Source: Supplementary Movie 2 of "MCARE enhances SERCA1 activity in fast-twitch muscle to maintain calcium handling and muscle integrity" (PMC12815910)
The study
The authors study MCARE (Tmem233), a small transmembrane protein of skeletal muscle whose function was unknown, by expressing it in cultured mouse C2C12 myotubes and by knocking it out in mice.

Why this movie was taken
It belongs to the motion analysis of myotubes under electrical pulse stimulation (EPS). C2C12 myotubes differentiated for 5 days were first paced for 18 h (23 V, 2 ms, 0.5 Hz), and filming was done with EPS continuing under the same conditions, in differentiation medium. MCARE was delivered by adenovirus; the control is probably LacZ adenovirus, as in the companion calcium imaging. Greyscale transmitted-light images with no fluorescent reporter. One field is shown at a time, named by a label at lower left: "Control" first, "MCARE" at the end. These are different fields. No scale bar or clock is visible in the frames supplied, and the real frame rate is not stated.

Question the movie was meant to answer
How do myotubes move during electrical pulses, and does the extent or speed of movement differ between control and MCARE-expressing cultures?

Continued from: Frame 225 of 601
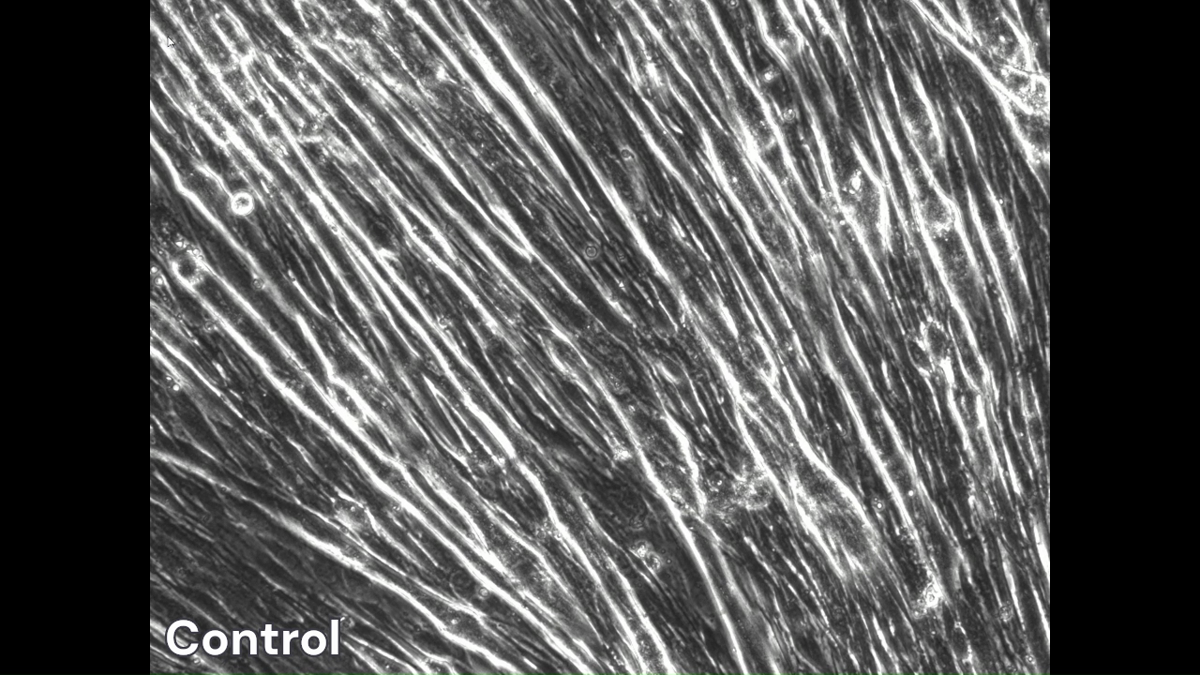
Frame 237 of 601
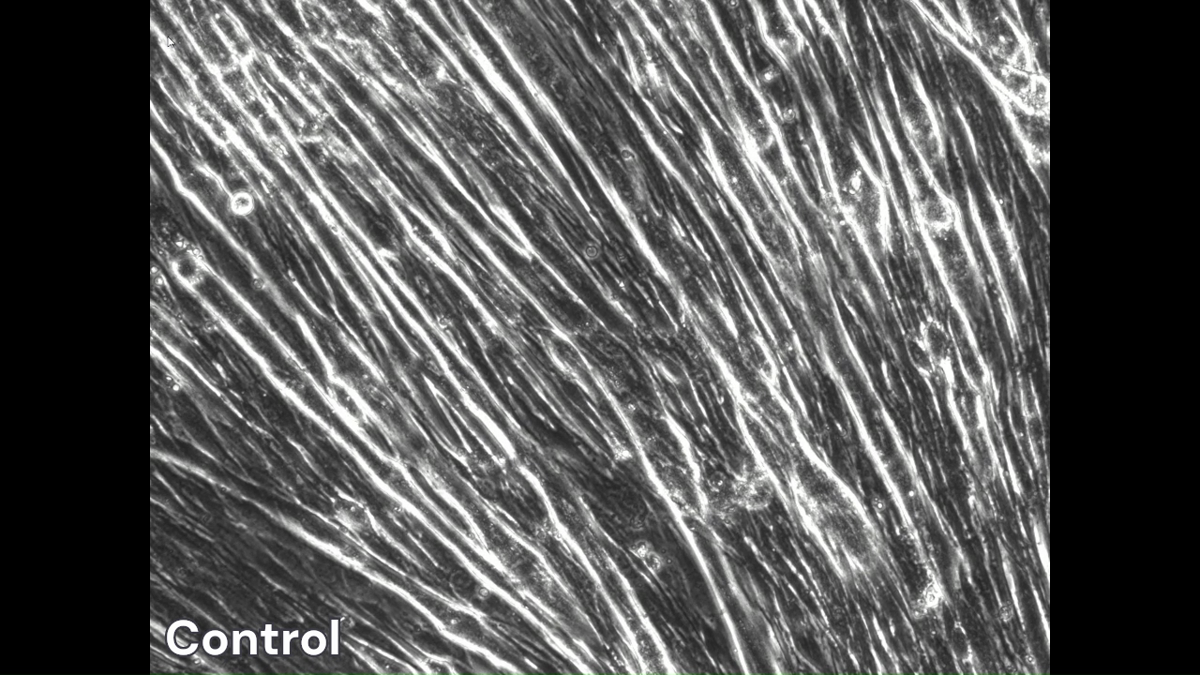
The control myotubes hold their contraction and only begin to let go. The junction below the granular patch and the thick myotube gain slightly more displacement after frame 225 and stay at their peak to about frame 233. They then ease back, so that about four fifths of the movement remains at frame 237. The sheet is therefore still shortened at the end of the interval.

The plateau is the stage when calcium is probably still high enough to keep cross-bridges cycling, while the pull is balanced by stretched adhesions and neighbouring cells. The first easing suggests that calcium is falling and cross-bridges are starting to detach, with elastic recoil helping. Outlines cannot rank these contributions. The rounded patch beside the bent myotube in the upper-right part brightens through this plateau, as in the earlier twitches, so its change again follows the shortening.

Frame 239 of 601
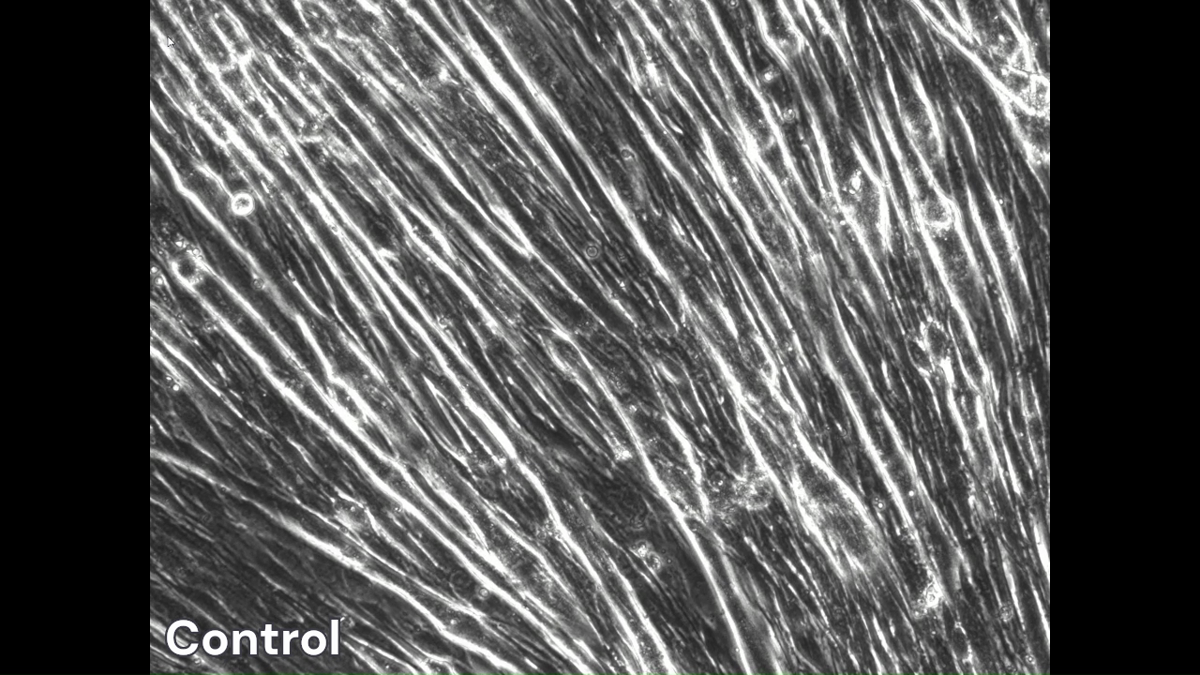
The control myotubes are letting go of the third twitch, and this is its quickest stretch of release so far. Within two frames the displacement across the sheet drops from about 80% to about 45% of its peak. The junction below the granular patch and the thick central-lower myotube move back toward rest, and the long left-hand neighbour loses the bend that the pull had given it. The movement reverses the path of the onset and there was no return to rest before it, so it is relaxation and not a new pull. The granular patch and small bodies stay put.

The same release, with the same straightening neighbour, came at the corresponding stage of the first twitch. The timing of relaxation therefore looks as repeatable as the timing of the pull. Falling calcium, cross-bridge detachment and recoil of stretched neighbours probably act together here. The step may look sharper than it was, because the file shows some images twice.

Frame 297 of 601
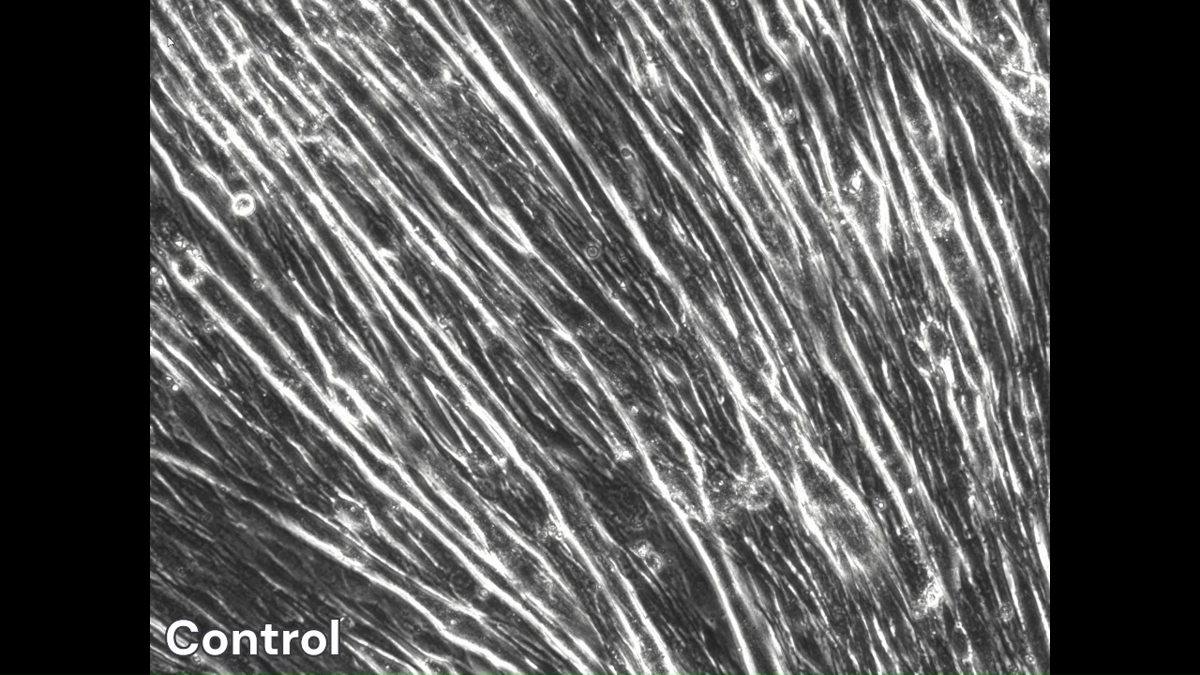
The control myotubes finish relaxing and rest until the end of the control clip. Less than half of the third twitch's displacement is left at the start. It falls to about an eighth by frame 249 and is nearly gone by frame 260, after which no further pull appears. The sheet ends at its resting length, attached and without contracture.

The rounded patch beside the bent myotube in the upper-right part dulls again more slowly, as after the first two twitches. It thickens or moves through focus with each contraction, and the myotube beside it stays intact.

The three twitches have nearly the same size and time course, at onsets about 94 and 92–93 frames apart. Their resting and contracted images differ slightly from cycle to cycle, so they are separate beats and not one sequence replayed. The control cells therefore follow a steady rhythm with complete relaxation each time, as expected if one calcium release follows each pulse.

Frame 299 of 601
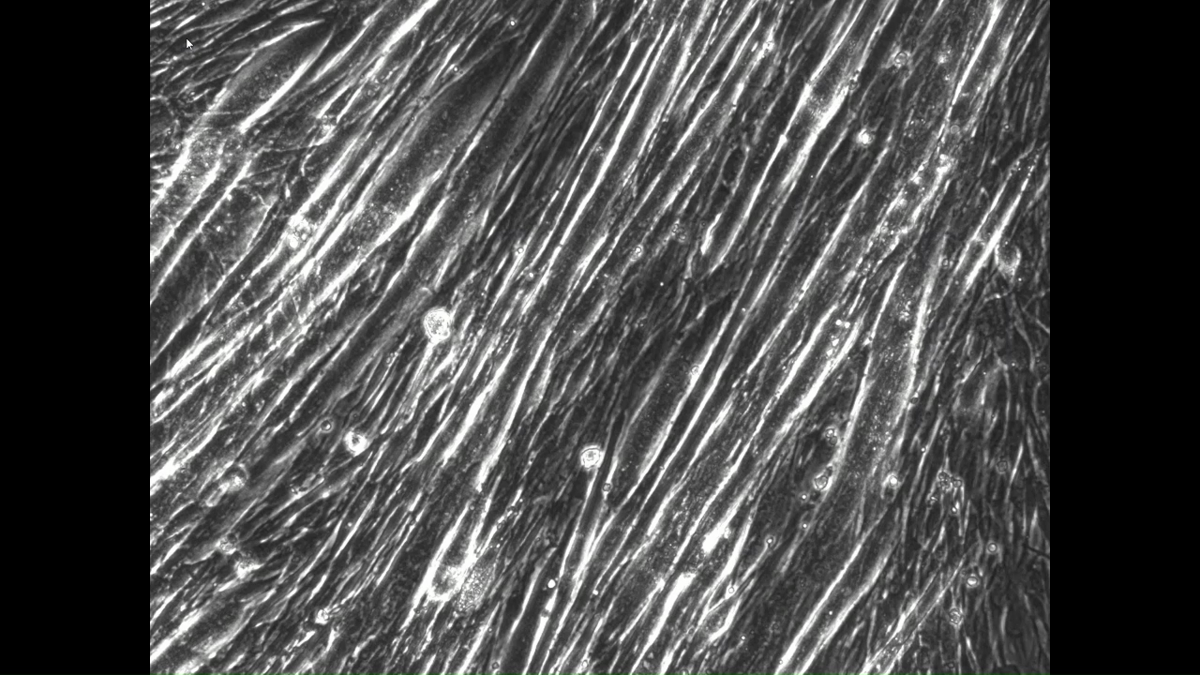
The movie has cut to a different culture, so nothing that differs from the last frame is a response of the control cells. The lower-left label is absent here; given the stated order this is probably the MCARE culture, but that needs the label to confirm it.

These cells also form an attached sheet of long, roughly parallel myotubes, some broad and granular, with slender cells packed between them. If they do express MCARE, it has not prevented fusion, elongation or alignment. Several rounded, refractile bodies, some seated on slender cells, are probably dying or detaching; one field cannot tie them to MCARE, the virus or pacing.

A single still cannot show whether these myotubes are twitching. In other work, small muscle membrane proteins such as sarcolipin and DWORF tune SERCA, so MCARE might alter calcium release or re-uptake. Twitch size, rise and release are what to compare, bearing in mind that width, anchorage and alignment also differ between fields.

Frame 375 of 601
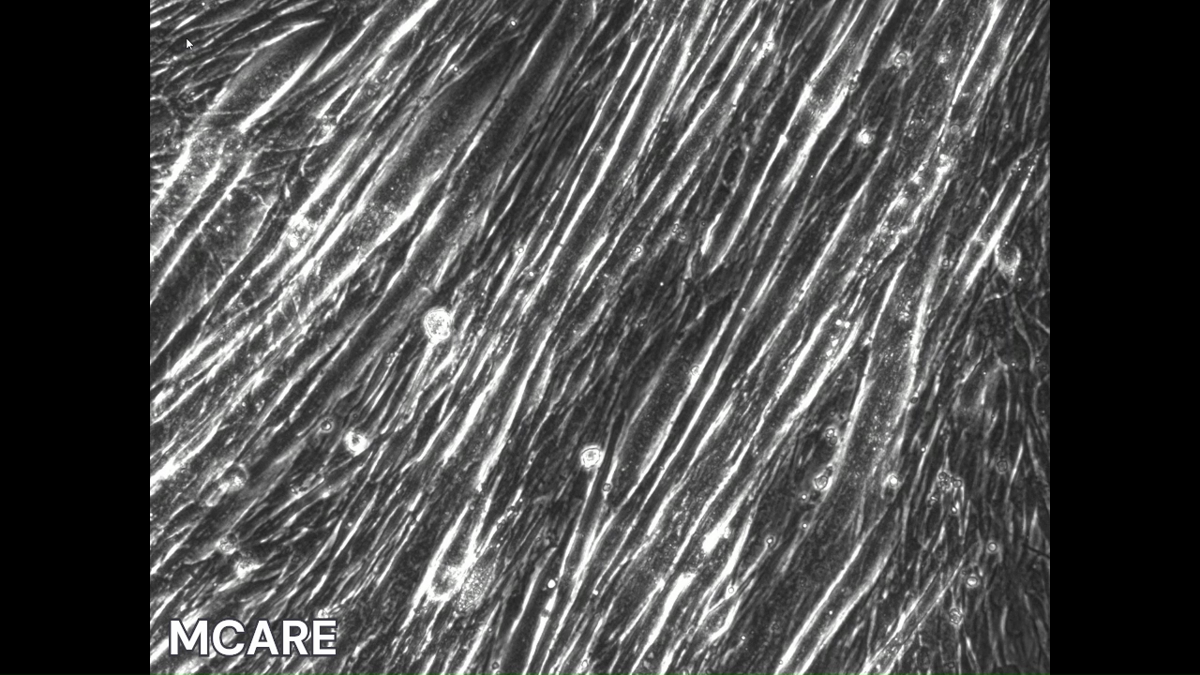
The field is now labelled MCARE, and its myotubes do move, but only slightly. When the clip opens, several are already a little displaced. They ease back quickly until about frame 309, then slowly to rest by about frame 330, as cells do at the end of a twitch. The sheet then holds still for some 40 frames. At frame 373 the broad granular myotubes, a long myotube below the large rounded body and other broad cells begin a new small shift together. The large rounded body itself stays put, because the slender cell under it is not one of those that pull.

The MCARE cells are therefore excitable, and they release enough calcium to pull and clear it well enough to return to rest. Their movement so far is a small fraction of the control's, around a tenth to a fifth of the displacement reached there, although this pull has only begun. Firm anchorage by packed neighbours, less calcium release or weaker sarcomeres could each keep it small.

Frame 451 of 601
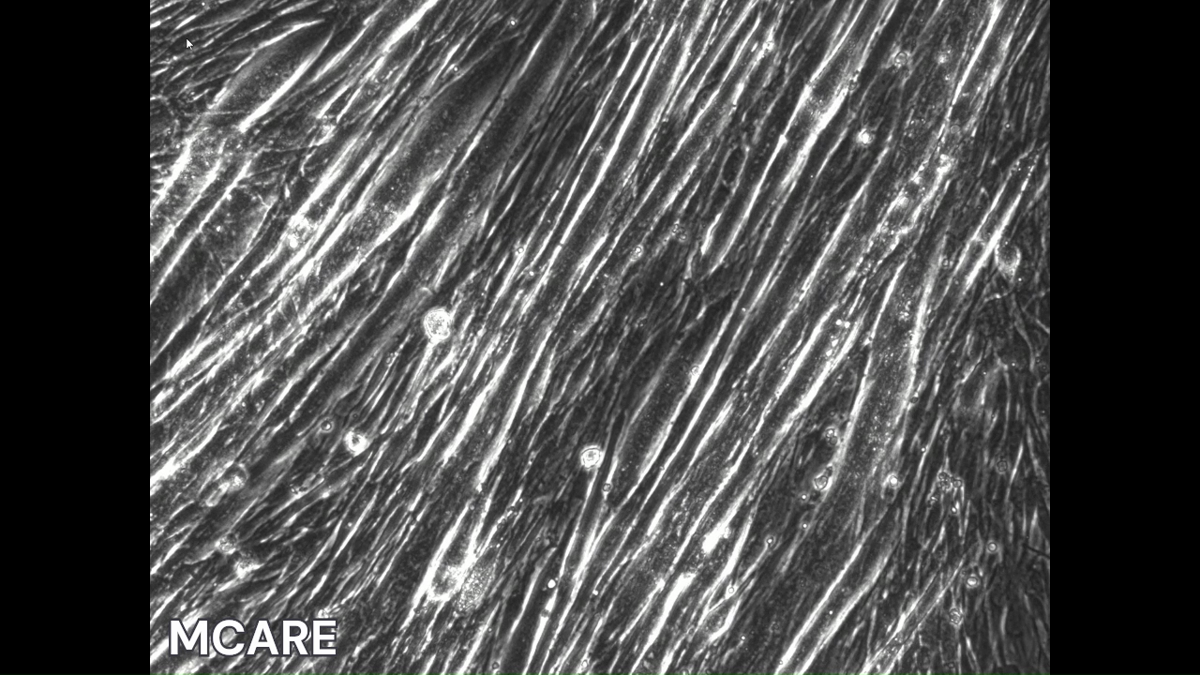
The MCARE myotubes complete a small twitch and then rest. Their displacement peaks at frames 377–381, falls to half by about frame 387 and to a quarter by about frame 393. A faint remainder fades slowly, and the sheet is then still to frame 451. The broad granular myotubes, the long myotube below the large rounded body and other broad cells in the sheet move mostly along their own length. Most slender cells between them do not move.

In the cells that move most, the peak is only about a quarter of the control's, and far less of the field takes part. The rise takes about as long as in the control, six frames or so, so the cells also move more slowly. The twitch stays above half its peak for about 12 frames, against 15–16 in the control, so it is somewhat briefer as well as smaller.

A weaker calcium release would fit, but so would firmer anchorage or less mature sarcomeres in this particular field.

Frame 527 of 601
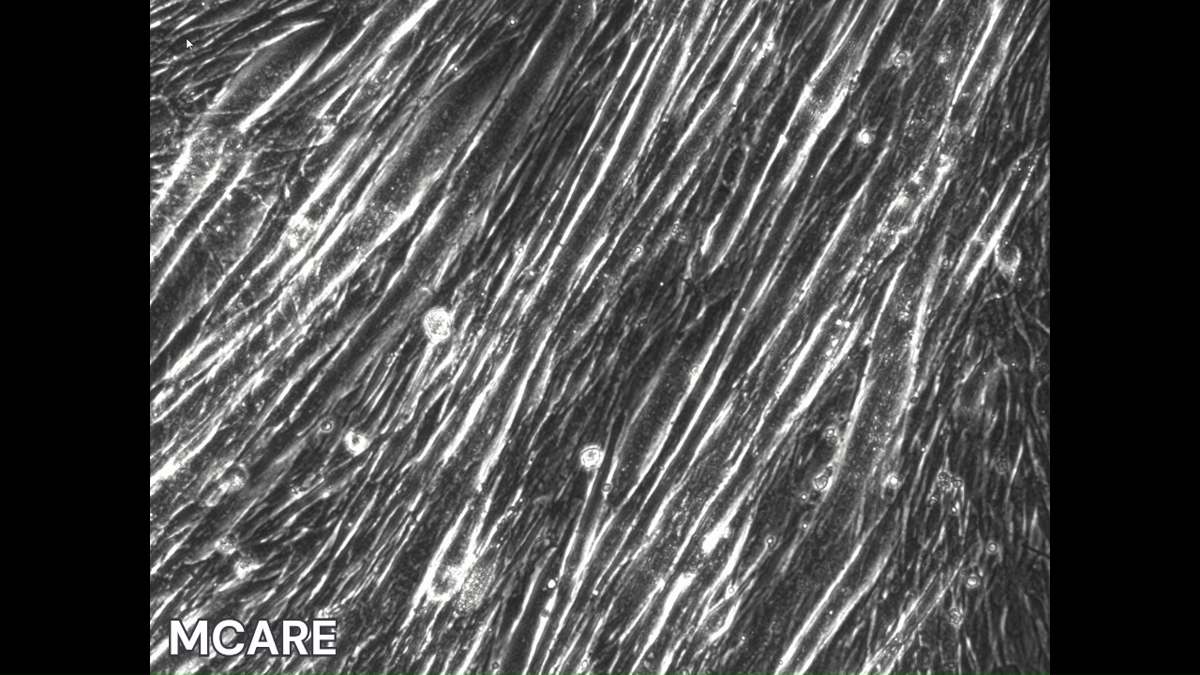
The MCARE myotubes twitch again, as weakly as before. They rest until about frame 465, begin to pull at 467, reach their peak at frames 471–475 and are half released by about frame 480. The rest of the interval is slow settling and stillness. The same broad myotubes move, again mainly along their length and by the same amount. The large rounded body on its slender cell is not carried along.

This onset comes about 94 frames after the last one, the same spacing as between control twitches. If both clips run at the same rate, the MCARE cells therefore follow the pulses one for one. Their small movement is not due to missed beats, so the difference must lie in what each pulse achieves: how much calcium is released, how well sarcomeres turn it into force, or how firmly the cells are held. Complete or nearly complete relaxation before each pull argues against calcium being left high.

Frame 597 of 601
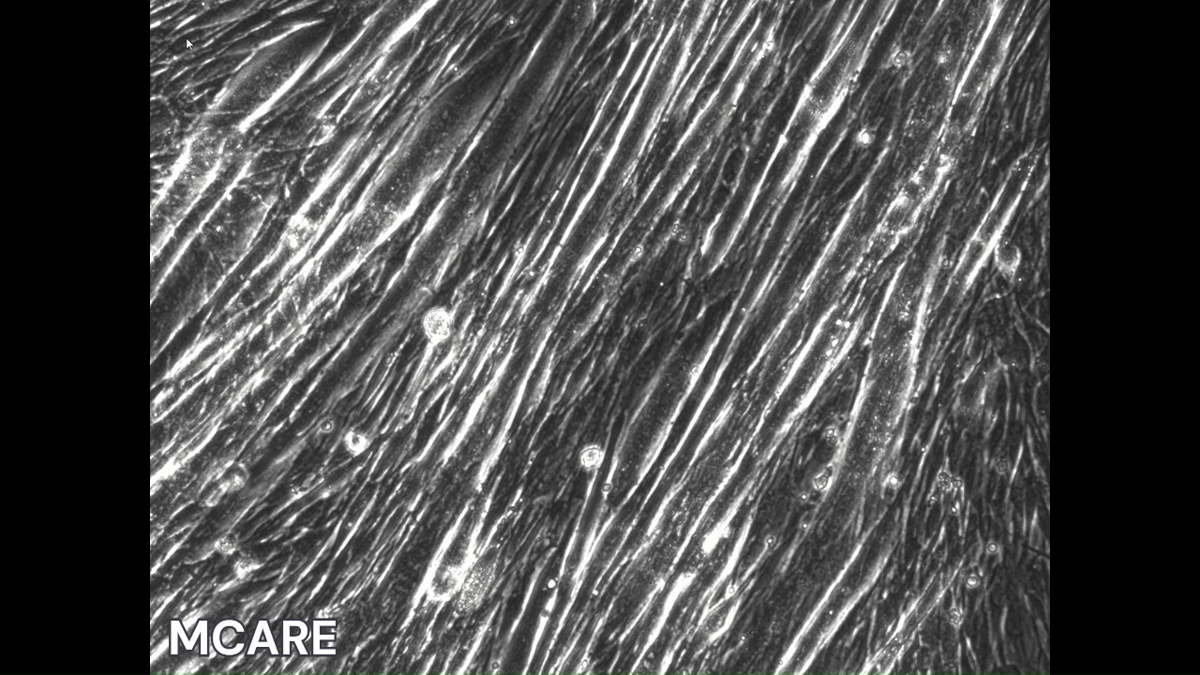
The MCARE myotubes give a third small twitch and settle back. They rest until about frame 559, start to pull at 561, peak at frames 565–569 and are half released by about frame 574. About an eighth of the movement is still fading at frame 597. The onset is again some 94 frames after the previous one, and the peak is the same as in the two earlier beats, so the response neither fails nor grows.

Taken together, the MCARE cells answer at the same rhythm as the control but move about a quarter as far in their most mobile parts, in fewer cells and more slowly. Their twitch is also slightly shorter. Smaller calcium release would explain a reduced pull at an unchanged rhythm, and faster calcium removal could shorten it. Neither is seen here, and this field also differs in packing, cell width and anchorage. The sheet stays attached and shows no contracture, so the weak movement is not due to damage or to cells locked in shortening.

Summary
In paced skeletal muscle cells, each pulse should depolarize the membrane, release calcium through RyR1 and let myosin pull on actin until SERCA clears the calcium. This movie shows only the mechanical result. The control myotubes form an attached, aligned sheet that twitches three times, with onsets near frames 36, 130 and 222. Each twitch rises within about eight frames, peaks (near 43, 137 and 227–231), is half released 15–18 frames after onset and then gives way to full rest. The beats are alike in size and are not replayed footage. From the cut at 299 a different field, labelled MCARE from 301, shows fused, aligned myotubes that are first relaxing from a contraction and then twitch three times, with onsets near 372, 466 and 561. These twitches are much smaller. Neither culture shows contracture or lasting shortening. The spacing is about 94 frames in both, which would fit 0.5 Hz if the clips run at about 47 frames per second. The true rate is not stated.

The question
In these two fields, MCARE-expressing myotubes move less and more slowly, at the same rhythm. In the most mobile tenth of each field, peak displacement with MCARE is about a quarter of the control's, and roughly a fifth of the field moves detectably, against nearly two thirds. The rise takes a similar time, so speed falls along with distance. The twitch stays above half its peak for about 12 frames, against 15–16. The companion calcium movie points the same way: in one evoked response each, fluorescence averaged over the field rises about 13% above baseline in control and 5% with MCARE, with similar decay. Smaller calcium release is therefore a likely reason, but the movies do not show how MCARE would cause it. There is one field per condition, and packing, width and anchorage differ, so this is an illustration and not a test.

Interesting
Twitching is uneven. In the control, one thick myotube and its branch move about 1% of the field's width while nearby debris stays fixed and other myotubes move less. In the MCARE field broad myotubes move and most slender cells do not. Sarcomere maturity, excitability or anchorage may differ between cells. I am sure of the unevenness, not its cause; calcium imaging during pacing, then α-actinin staining of the same cells, would test it.

A rounded granular patch beside a bent control myotube brightens with all three twitches, lags the pull by about ten frames and fades more slowly than the movement. It probably thickens or changes focus as the cell shortens. I am confident that it follows contraction; focus stacks locked to each pulse, with a membrane dye, would show what changes.

MCARE cells miss no beat, so failed pacing is unlikely to explain their weak pull. Calcium release, force per sarcomere or mechanical restraint could be limiting. Caffeine to release calcium directly, with force measured on soft substrates, would separate these.

